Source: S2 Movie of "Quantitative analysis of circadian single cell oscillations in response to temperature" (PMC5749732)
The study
The authors image bioluminescence from single cultured mouse cells (ear fibroblasts and dispersed suprachiasmatic nucleus neurons) for many days, before, during and after repeated temperature cycles, and measure period, phase and amplitude of each cell's circadian rhythm.

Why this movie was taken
It is the fibroblast recording with the T24 cycle (12 h at 33°C, 12 h at 37°C, six repeats planned, constant 37°C before and after). Primary ear fibroblasts from PER2::LUC mice were mixed about 1:20 with non-luminescent C57Bl/6 wild-type fibroblasts and grown to confluence, so only the sparse reporter cells give light. Grey level is light from the PER2-luciferase fusion, with luciferin in the medium. Serum was lowered to 3% to limit division and movement. Single panel, 10x objective, 30-min exposures; no scale bar seen in the frames supplied. The movie opens with a title card ("T24, dT=4K"). White number, top right: recording time in days; red text, bottom right: culture temperature. The last frame reads 11.676 days.

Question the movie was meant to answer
How does the light from individual fibroblasts vary over days, and does its timing change when the temperature is cycled?

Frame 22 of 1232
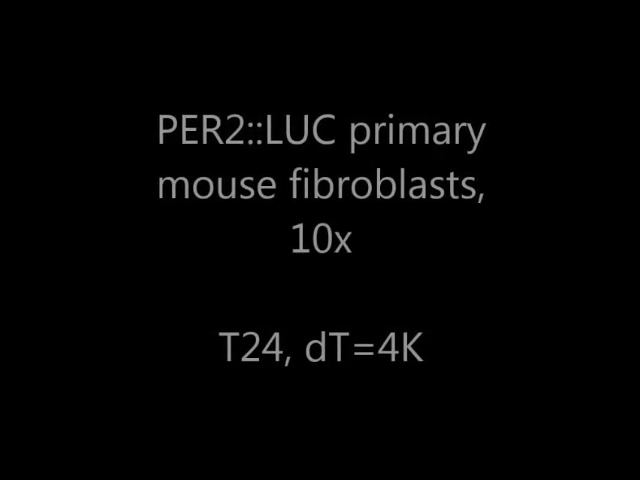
Each fibroblast in this culture should carry its own circadian clock, a transcriptional feedback loop that turns about once a day. From other work, CLOCK and BMAL1 switch on the *Per* and *Cry* genes; PER and CRY proteins build up over hours, enter the nucleus and shut off their own transcription, then are phosphorylated, ubiquitinated and degraded, so the loop restarts. In the reporter cells PER2 is fused to luciferase, so light follows the amount of PER2 protein, provided luciferin, ATP and oxygen are not limiting. Luciferase chemistry is itself temperature-sensitive, so a brightness step at a temperature change need not mean a change in PER2.

Fibroblast clocks couple weakly at best, unlike SCN neurons, so neighbours usually drift out of phase at constant temperature. The 4 K cycle ("T24, dT=4K") asks whether daily warmth and cooling can pull these independent clocks into a common phase. Heat-shock factor HSF1 and cold-inducible RNA-binding proteins are candidate routes. Free-running period, by contrast, is normally temperature-compensated. Keeping a common phase after the cycles would point to true entrainment rather than a directly driven signal.

The frame is still the title card and shows no cells, so their starting phases and brightness are unknown.

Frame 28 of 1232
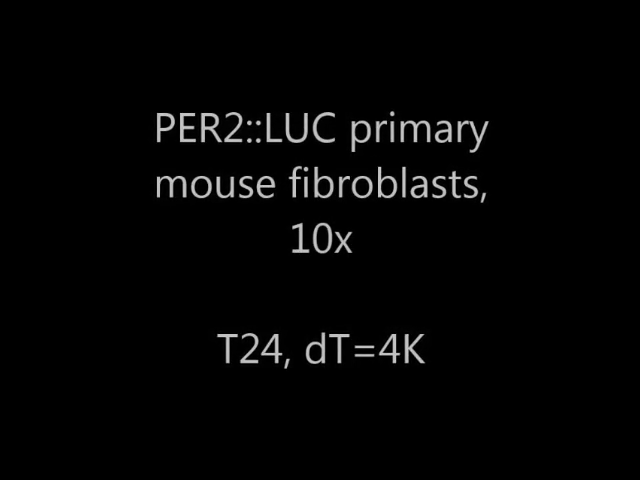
No fibroblast has come into view yet: the title card is still fading in, and its rising brightness is not PER2::LUC light. This interval therefore says nothing about the clocks, and the cells' starting phases remain unknown.

One caution matters for the first cell images. In other work, a medium change or serum shift can by itself reset fibroblast clocks, by rapidly inducing *Per1* and *Per2*. If the reporter cells start out peaking together at constant 37°C, that would probably reflect how the culture was prepared rather than coupling between cells, and the phases should then spread over the following days as each cell runs at its own slightly noisy period. That early spread is the baseline for judging whether the temperature cycles bring the cells together.

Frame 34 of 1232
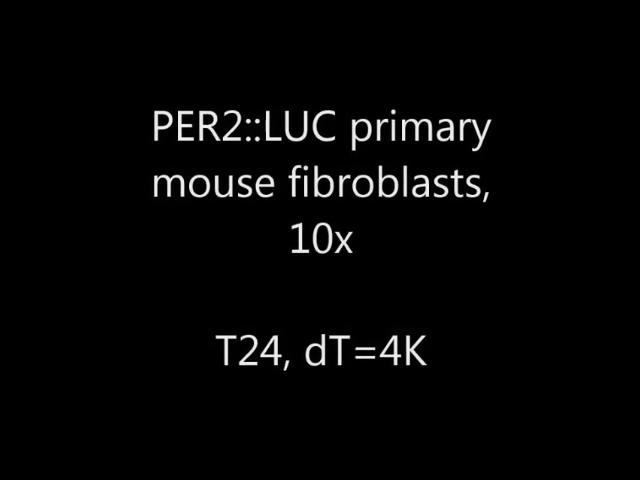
The fibroblasts are still out of view: only the title card is shown, so this interval adds nothing about PER2 levels, phase or synchrony.

The culture design does shape how the first cell images should be read. With about one reporter cell per twenty wild-type cells, each light source will probably be a single fibroblast, and the dark space between them is confluent tissue whose clocks are presumably running unseen. Any weak paracrine influence between fibroblasts would therefore come mostly from silent neighbours, and the reporter cells serve as a sample of the whole sheet. Because PER2 is itself degraded each cycle in other work, and the fused luciferase goes with it, a cell's light should be able to fall as well as rise within a day. A lasting loss of light would instead suggest cell death, departure from the field or exhausted luciferin.

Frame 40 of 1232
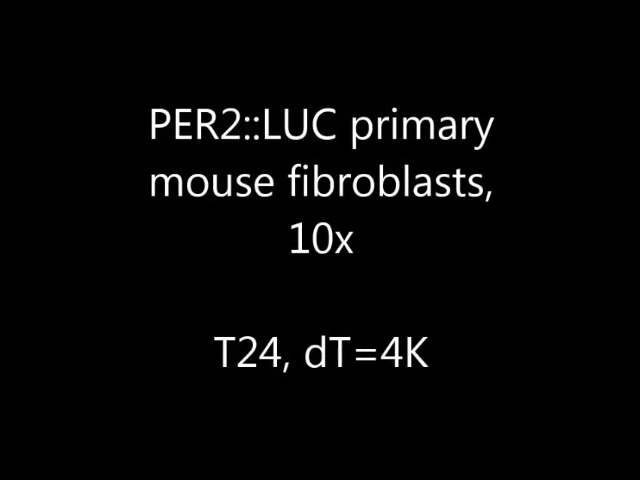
The fibroblasts have still not been shown: this interval is title card throughout, so PER2::LUC level, phase and synchrony remain unknown.

The "T24" label does bear on what will count as evidence. In other work, single fibroblasts free-run at periods scattered around a day, often by an hour or more between cells, so a 24 h temperature cycle probably asks most clocks for only a modest daily phase correction. A cell whose own period is already close to 24 h could look locked to the cycle without responding to it. The stronger sign of entrainment would be cells that start at different phases moving, over several cycles, toward a consistent timing relative to warming and cooling. Cells with longer intrinsic periods would be expected to settle at a later phase than those with shorter ones.

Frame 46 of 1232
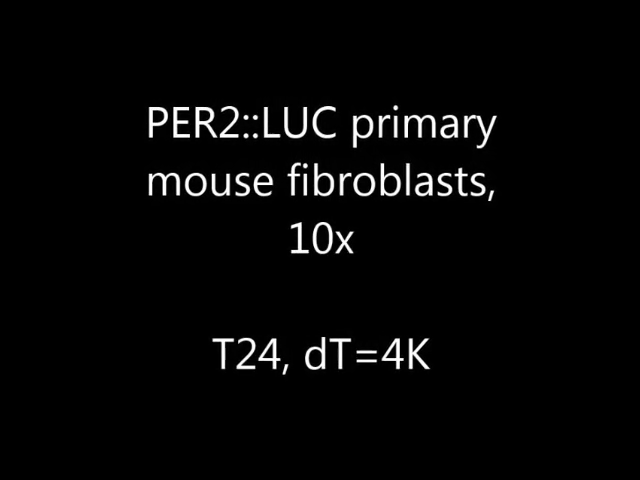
The fibroblasts remain unseen: the title card still fills the view, so this interval gives no evidence about PER2::LUC level, phase or synchrony, and no recording time has begun to run.

One point about time resolution is worth adding before cells appear. Each cell image sums 30 minutes of light because a single fibroblast probably holds few PER2::LUC molecules and emits few photons. That is short against a roughly daily rise and fall, so the slow accumulation and degradation of PER2 should be well sampled. It is too coarse to resolve how an enzyme responds within minutes of a temperature step. A brightness jump shared by all cells within one or two exposures of a step would therefore fit a direct effect on luciferase, whereas a change building over hours would fit altered PER2 synthesis or turnover better.

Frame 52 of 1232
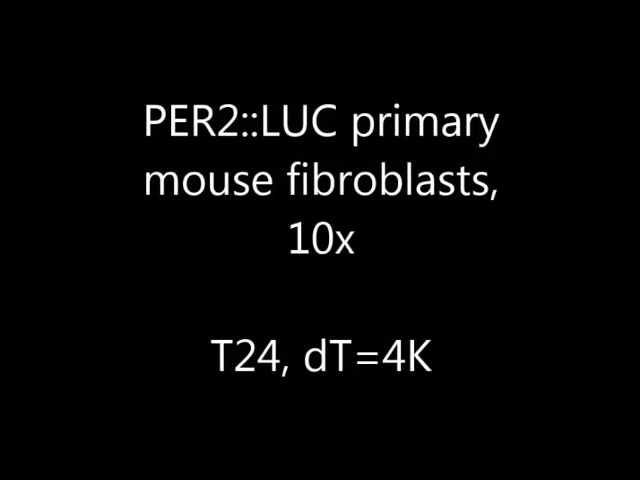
The fibroblasts are still hidden behind the title card, so this interval shows nothing about PER2::LUC level, phase or synchrony.

Single-cell imaging matters here because the summed light of a dish is ambiguous. In other work, a fibroblast culture's total rhythm fades over days largely because its cells drift apart, while individual clocks keep cycling. A stronger shared rhythm during the temperature cycles could likewise come from better-aligned phases, from larger PER2 swings within each cell, or from both. Following the same cell before, during and after the cycles is what can separate these possibilities.

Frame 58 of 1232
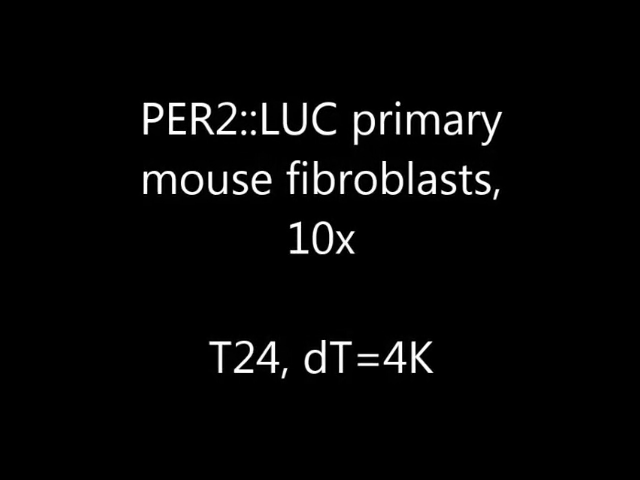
The fibroblasts are still not shown: the title card fills this interval too, so PER2::LUC level, phase and synchrony remain unknown.

The size of the temperature step is relevant to the biology. A 4 K swing between 33 and 37°C stays below frank heat shock, so any phase shift would probably come from physiological temperature sensing rather than from damage and recovery. It is larger than the daily core-temperature swing of a mouse, usually a degree or two, but skin of the ear, where these cells originated, runs cooler and more variable than the core. In other work, daily temperature rhythms of a few degrees or less can set the phase of peripheral clocks, while the intact SCN resists them through coupling between its neurons. Fibroblasts, lacking strong coupling, would therefore be expected to follow the cycle fairly readily.

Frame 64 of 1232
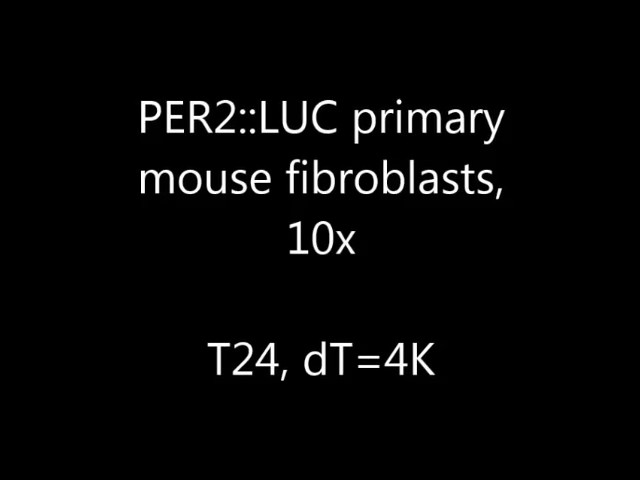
The fibroblasts are still out of view behind the title card, so this interval adds nothing about PER2::LUC level, phase or synchrony.

The lowered serum matters for reading single-cell traces later. When a fibroblast divides, its PER2::LUC is shared between two daughters, so a cell's light could drop abruptly without any faster PER2 degradation. In other work, proliferating fibroblasts also show coupling between the cell cycle and the circadian clock, which can shift or shorten the rhythm. A confluent culture in 3% serum should be mostly quiescent, so a slow daily rise and fall in one cell would more safely be read as its clock. A sudden drop alongside the appearance of a second light source would instead suggest division.

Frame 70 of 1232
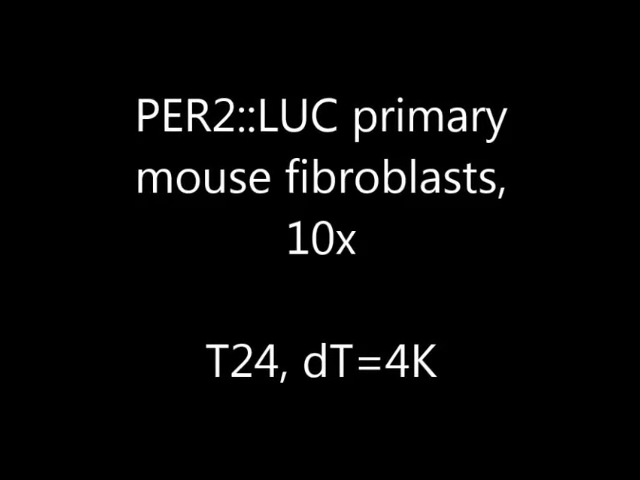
The fibroblasts are still out of view behind the title card, so this interval shows nothing about PER2::LUC level, phase or synchrony.

What the fusion protein reports will matter once cells appear. In other work, PER2::LUC mice carry luciferase joined to PER2 at its own gene, so the fusion keeps the native promoter and PER2's own degradation signals, and the protein peaks some hours after *Per2* transcription does. A cell's brightest moment will therefore mark late accumulation of the repressor, not peak gene activation. If warming induces *Per2* transcription, perhaps through HSF1, the extra protein would probably appear with a delay, and if cooling or warming alters PER2 degradation, the falling side of the rhythm should change instead. Light alone cannot cleanly separate these two routes.

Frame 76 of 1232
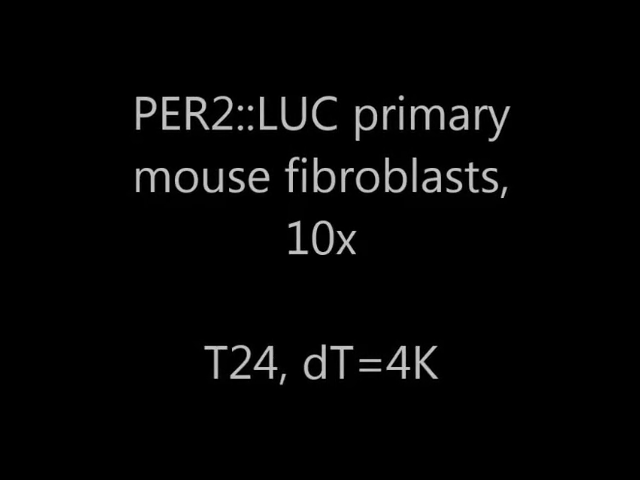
The fibroblasts are still not visible: the title card is fading out, and its dimming is not a fall in PER2::LUC light, so PER2 level, phase and synchrony remain unknown.

When the cells do appear, a single image will not reveal their phases. A bright fibroblast might be near its PER2 peak, or it might be a large cell with high average expression caught on its rising or falling side. In other work, cultured fibroblasts differ widely in mean reporter level and in rhythm amplitude, and each cell's cycle length also varies from day to day, probably because clock transcripts and proteins are made in small, noisy numbers. Phase therefore has to be judged from each cell's own rise and fall over at least a day, compared with its own mean rather than with its neighbours' brightness.

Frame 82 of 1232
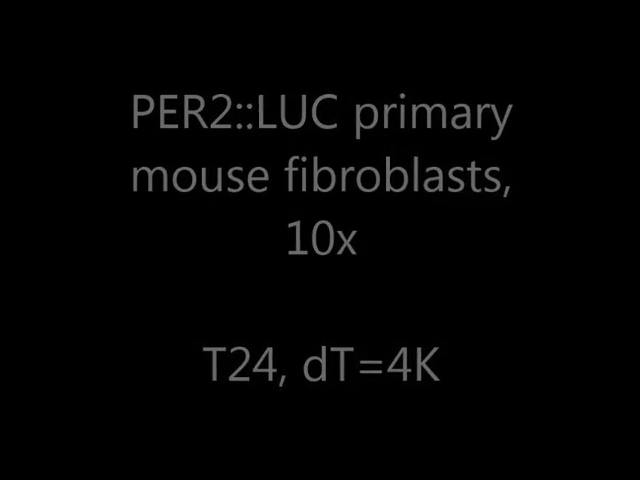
The fibroblasts are still out of view: the title card continues to fade, which says nothing about PER2::LUC, so PER2 level, phase and synchrony remain unknown.

The length of the recording limits what each cell's clock can reveal. Its clock runs to 11.991 days, so if all six 24 h cycles are completed, about six days at constant 37°C remain to be shared between the stretches before and after. Each fibroblast would then show only a few free-running PER2 cycles on either side. Because single-cell cycle length is noisy in other work, with a cycle-to-cycle scatter near 2 h (PMC3315561), a small apparent change in one cell's period after the temperature cycles could be chance. Phase should be more telling: if the cycles truly reset the clocks, the first PER2 peaks after release should follow on from the entrained timing in most cells, before their differing periods spread them apart again.

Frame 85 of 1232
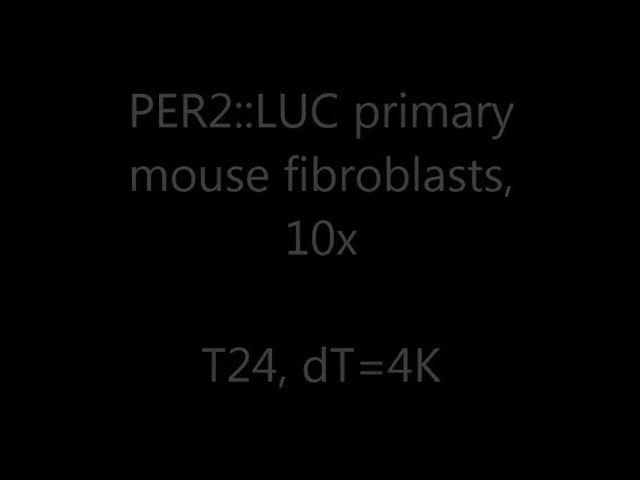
The fibroblasts are still not visible: only the fading title card is shown, so PER2 level, phase and synchrony remain unknown.

When the first temperature step arrives, the same change will meet each cell's clock at a different point if their phases are scattered. In other work, a brief temperature pulse can advance, delay or barely move a clock depending on its phase, probably because induced or altered PER has a different effect when the repressor is accumulating than when it is being cleared. Unequal first responses among the reporter cells would therefore not mean that some are insensitive to temperature. Early cells being delayed while late cells are advanced is how repeated cycles could draw them together.

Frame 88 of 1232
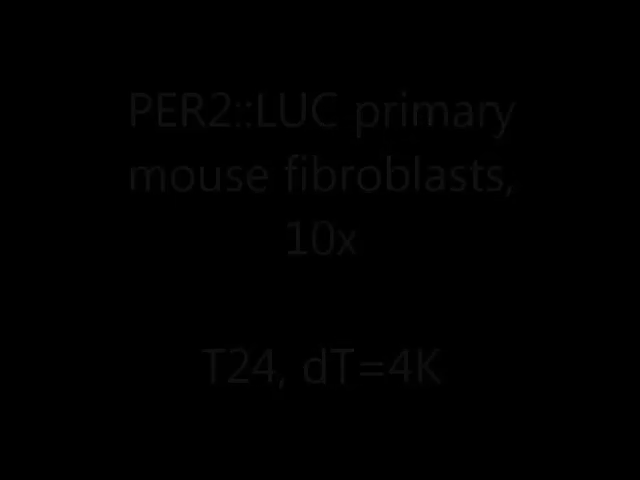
The fibroblasts are still not visible: the title card has almost faded to black, and this darkness is not a trough in PER2::LUC, so PER2 level, phase and synchrony remain unknown.

Where the light sits within each cell may be worth noting once reporter cells appear. In other work, PER2 is made in the cytoplasm, binds CRY and moves into the nucleus, where the complex restrains CLOCK and BMAL1. The fusion protein should follow that path, so light could come from both compartments. At 10x, with few photons per cell, the two will probably blur into one spot. A cell's brightness would then report its total PER2, not how much is in the nucleus acting as a repressor, and a change in nuclear entry alone could shift the clock without an immediate change in light.

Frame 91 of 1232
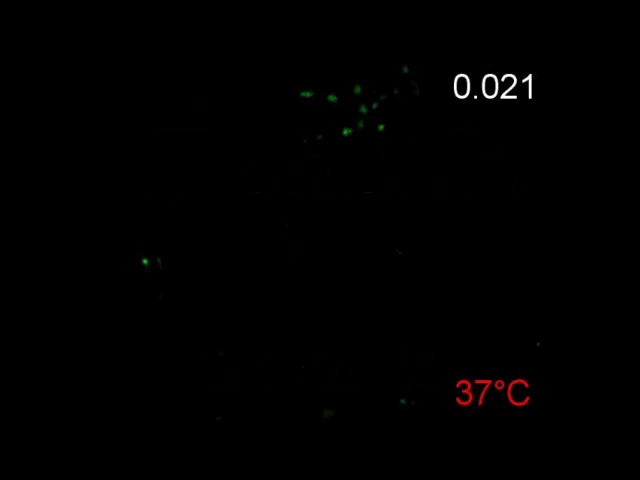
The reporter fibroblasts are now in view at constant 37°C, and several already hold enough PER2::LUC to give clear light in what is evidently the first 30-minute exposure (0.021 days). About ten brighter and fainter cells sit in one loose group, with one bright cell and a weak neighbour far from it and a few faint sources elsewhere. The wide dark areas are presumably filled by wild-type cells.

The grouping is tighter than even mixing at 1:20 would suggest. Some of these cells may be sisters that divided before confluence, or they may have settled as a clump. Related cells can inherit similar clock phases, so early agreement within the group would not by itself show coupling. My earlier picture of isolated reporters scattered through the sheet therefore fits the outlying cells better than this group.

The brightness differences could reflect clock phase, expression level or cell size, and one image cannot tell which.

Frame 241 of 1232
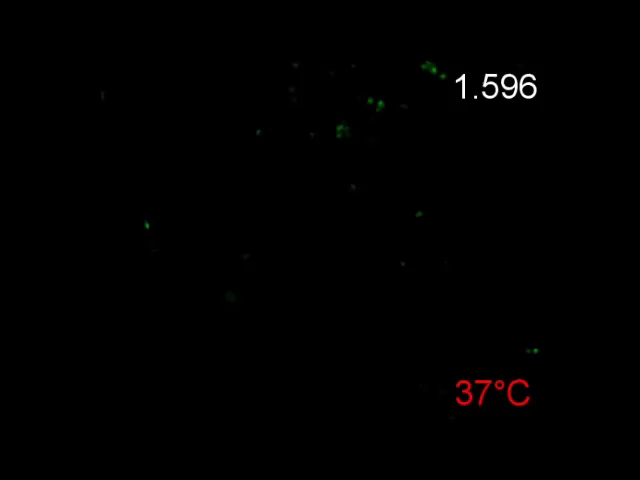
The fibroblasts' clocks are free-running at a steady 37°C, and PER2 is already rising and falling within single cells. One mid-field cell is bright near 0.45–0.55 days, almost dark by 0.8–1.05, and bright again at 1.6. That return after about a day fits build-up of PER2 followed by its degradation, and since the light recovers, neither cell death nor spent luciferin explains the loss.

The cells are not in step. A pair at the far edge peaks near 0.65 and is nearly dark by 1.05, when the isolated cell on the opposite side has brightened again from its dip near 0.85. With no temperature change to blame, this argues against strong coupling. Yet the brighter cells' summed light falls by more than half between about 0.3 and 1.1 days and is only partly back by 1.6, so a weak common phase may remain, perhaps from the medium change.

Most cells of the original group fade where they sit during the first half day while others nearby light up, so the group's changing outline mainly shows different clocks taking turns. The isolated cell does shift, so some crawling persists despite low serum.

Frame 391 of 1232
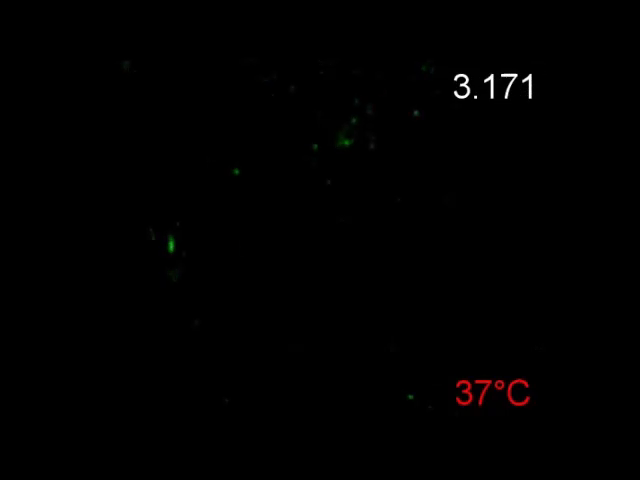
The fibroblasts' clocks are still free-running at 37°C, and distant cells now show different phases. A cell near the lower edge holds visible PER2::LUC at 1.85–2.12 days, loses it by 2.37–2.63 and regains it by 2.92, and the cell flanking the main group follows much the same course. The far-edge pair peaks earlier, at 1.60–1.85, is nearly dark by 2.12 and recovers only weakly at 2.63, when those two are near their troughs. Each sequence fits roughly daily PER2 accumulation and degradation, with clocks offset by about a quarter cycle.

The mid-field cell fades by 1.85 and shows no comparable return, which weakens my earlier use of it as a sustained rhythm. A missed or low-amplitude peak, migration or cell death could explain this.

The once-isolated cell gains bright neighbours by 2.12, dims at 2.37 and is bright again at 2.63. That is too quick for an ordinary circadian cycle, so different cells probably contribute; division or arrival by crawling are both possible.

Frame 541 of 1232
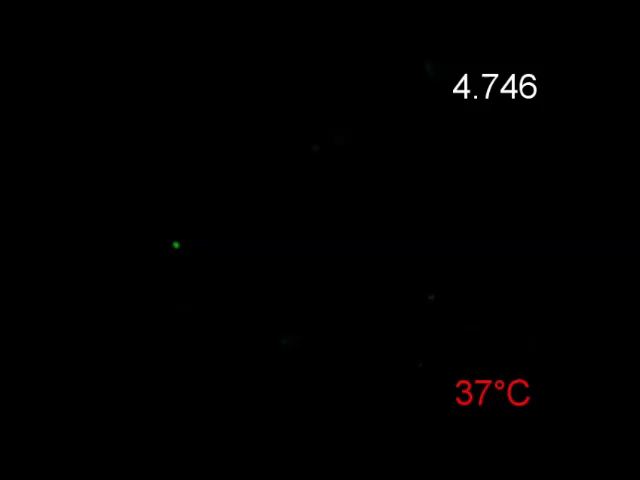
The fibroblasts' clocks meet their first cold phase here with phases still scattered. The culture is at 33°C from 4.20 to just after 4.70 days. The isolated cell's PER2::LUC is brightest near 3.45, undetectable at 3.95, already returning at 4.16–4.18 while still warm, highest near 4.4 with a neighbour, and falling before rewarming. Those highs lie about a day apart, so its rise needs no temperature trigger. In other work luciferase in cells glows more on warming from 30 to 37°C (PMC5117186), so a direct enzyme effect should not brighten a cell in the cold.

The main group does the opposite: its brighter light peaks near 3.96, has halved by 4.18, just before cooling, and is almost gone by 4.4–4.5. Both trends began before the step, so they look like independent clocks running on through it, although cold may have hastened the group's fall. The group is still dim just after rewarming, which fits low PER2, though movie compression drops faint light there.

A mid-field source lit near 3.6, two daily cycles after 1.6, may be the earlier mid-field cell returning. One cycle cannot show entrainment.

If all six cycles run, only about two days at constant 37°C will follow the last cold phase, so post-cycle period will be poorly measured.

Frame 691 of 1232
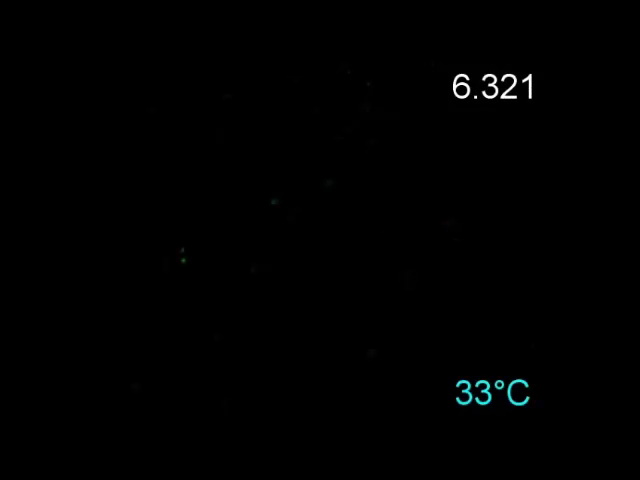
The fibroblasts' clocks keep cycling through the second cold phase (5.25 to about 5.76 days) and reach the start of the third near 6.3, without yet sharing a phase. Cells in the upper field regain PER2::LUC by 4.998 days, are still visible early in the cold at 5.271, fade by 5.523, begin to return late in the cold and peak near 5.94 after rewarming. Most have dimmed again by 6.2, while still at 37°C, so one fall came in the cold and the next in the warm. Their recovery largely rules out cell loss for the earlier darkness; it was probably a PER2 trough.

A cell nearer mid-field runs later: it is clearest at 5.25 and 6.32, and undetectable at 6.069. The once-isolated cell's site, now a pair, is weak at 4.998, brightest at 5.44–5.60, weak at 6.069 and bright again at 6.321.

Cooling alone therefore does not set the light. The pair is brighter at 6.321 than at a similar point in the cold at 5.271, which might be a phase advance, but noise or cell turnover could also explain it. Peaks also look dimmer overall, possibly from reduced amplitude or luciferin loss.

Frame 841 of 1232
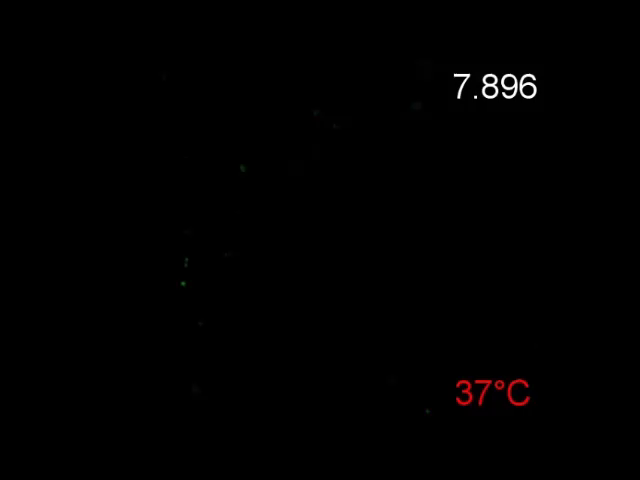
The fibroblasts' clocks run through the rest of the third cycle and the whole fourth cold phase (7.35 to about 7.86 days), still without one common phase. At the left-hand site the pair holds PER2::LUC from 6.321 to about 7.1 days, across the change from cold to warm, then is dark until about 7.9. A separate lower neighbour lights from about 6.55, peaks near 7.0, is undetectable by 7.27 and is bright again by 7.58 while still at 33°C. Cold therefore neither suppresses nor raises the light by itself; this looks like PER2 clearance and renewed accumulation in two cells with different timing.

An upper-field cell peaks near 7.17, is still bright at 7.35 and has faded by 7.52, when almost no cell is bright. That may be an early alignment of troughs soon after cooling, but it is weak evidence, because movie compression drops faint light just before this and the brighter cells are few.

The pair's darkness at 7.350, the same point in the cold as 6.321, undercuts my suggested phase advance. The mid-field cell also misses its expected cold-phase peak. A source lit at 7.896 sits at the site of the cell that flanked the main group on days 2–3, so it may be that cell or a newcomer.

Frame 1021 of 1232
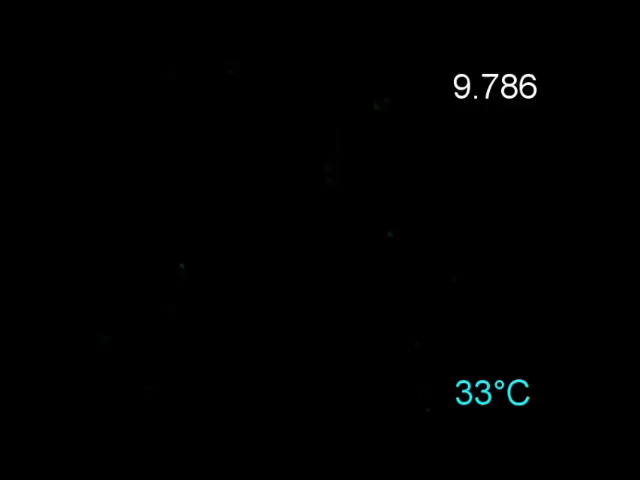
The fibroblasts' clocks run through the fifth cold phase (8.40 to about 8.93 days) and into the sixth (from 9.45), with only a hint of shared timing. Brighter PER2::LUC is absent everywhere from about 8.44 to 8.57, just after cooling, much as at 7.52, and is renewed by 8.65–8.9, late in the cold. That repeats a low early in the cold, and could reflect entrainment or direct temperature effects. The completely dark look at 8.526 overstates it, because movie compression drops faint light at that moment.

Upper-field cells add little: their light stays very faint, dims by 8.2–8.6, is slightly higher late in the cold and after rewarming, falls by 9.471 and returns by 9.786.

Exceptions remain. The left-hand pair brightens at 8.211, still warm, and again near 8.75, probably different cells. Two mid-field sources are out of step, one peaking near 9.12 and another near 9.53.

Peaks are far dimmer than before the cycles, perhaps from luciferin loss, cell loss or damping, though compression also exaggerates the dimness at 9.786.

Each temperature cycle occupies about 1.05 days on the displayed clock rather than one, so phase is better read against the temperature steps.

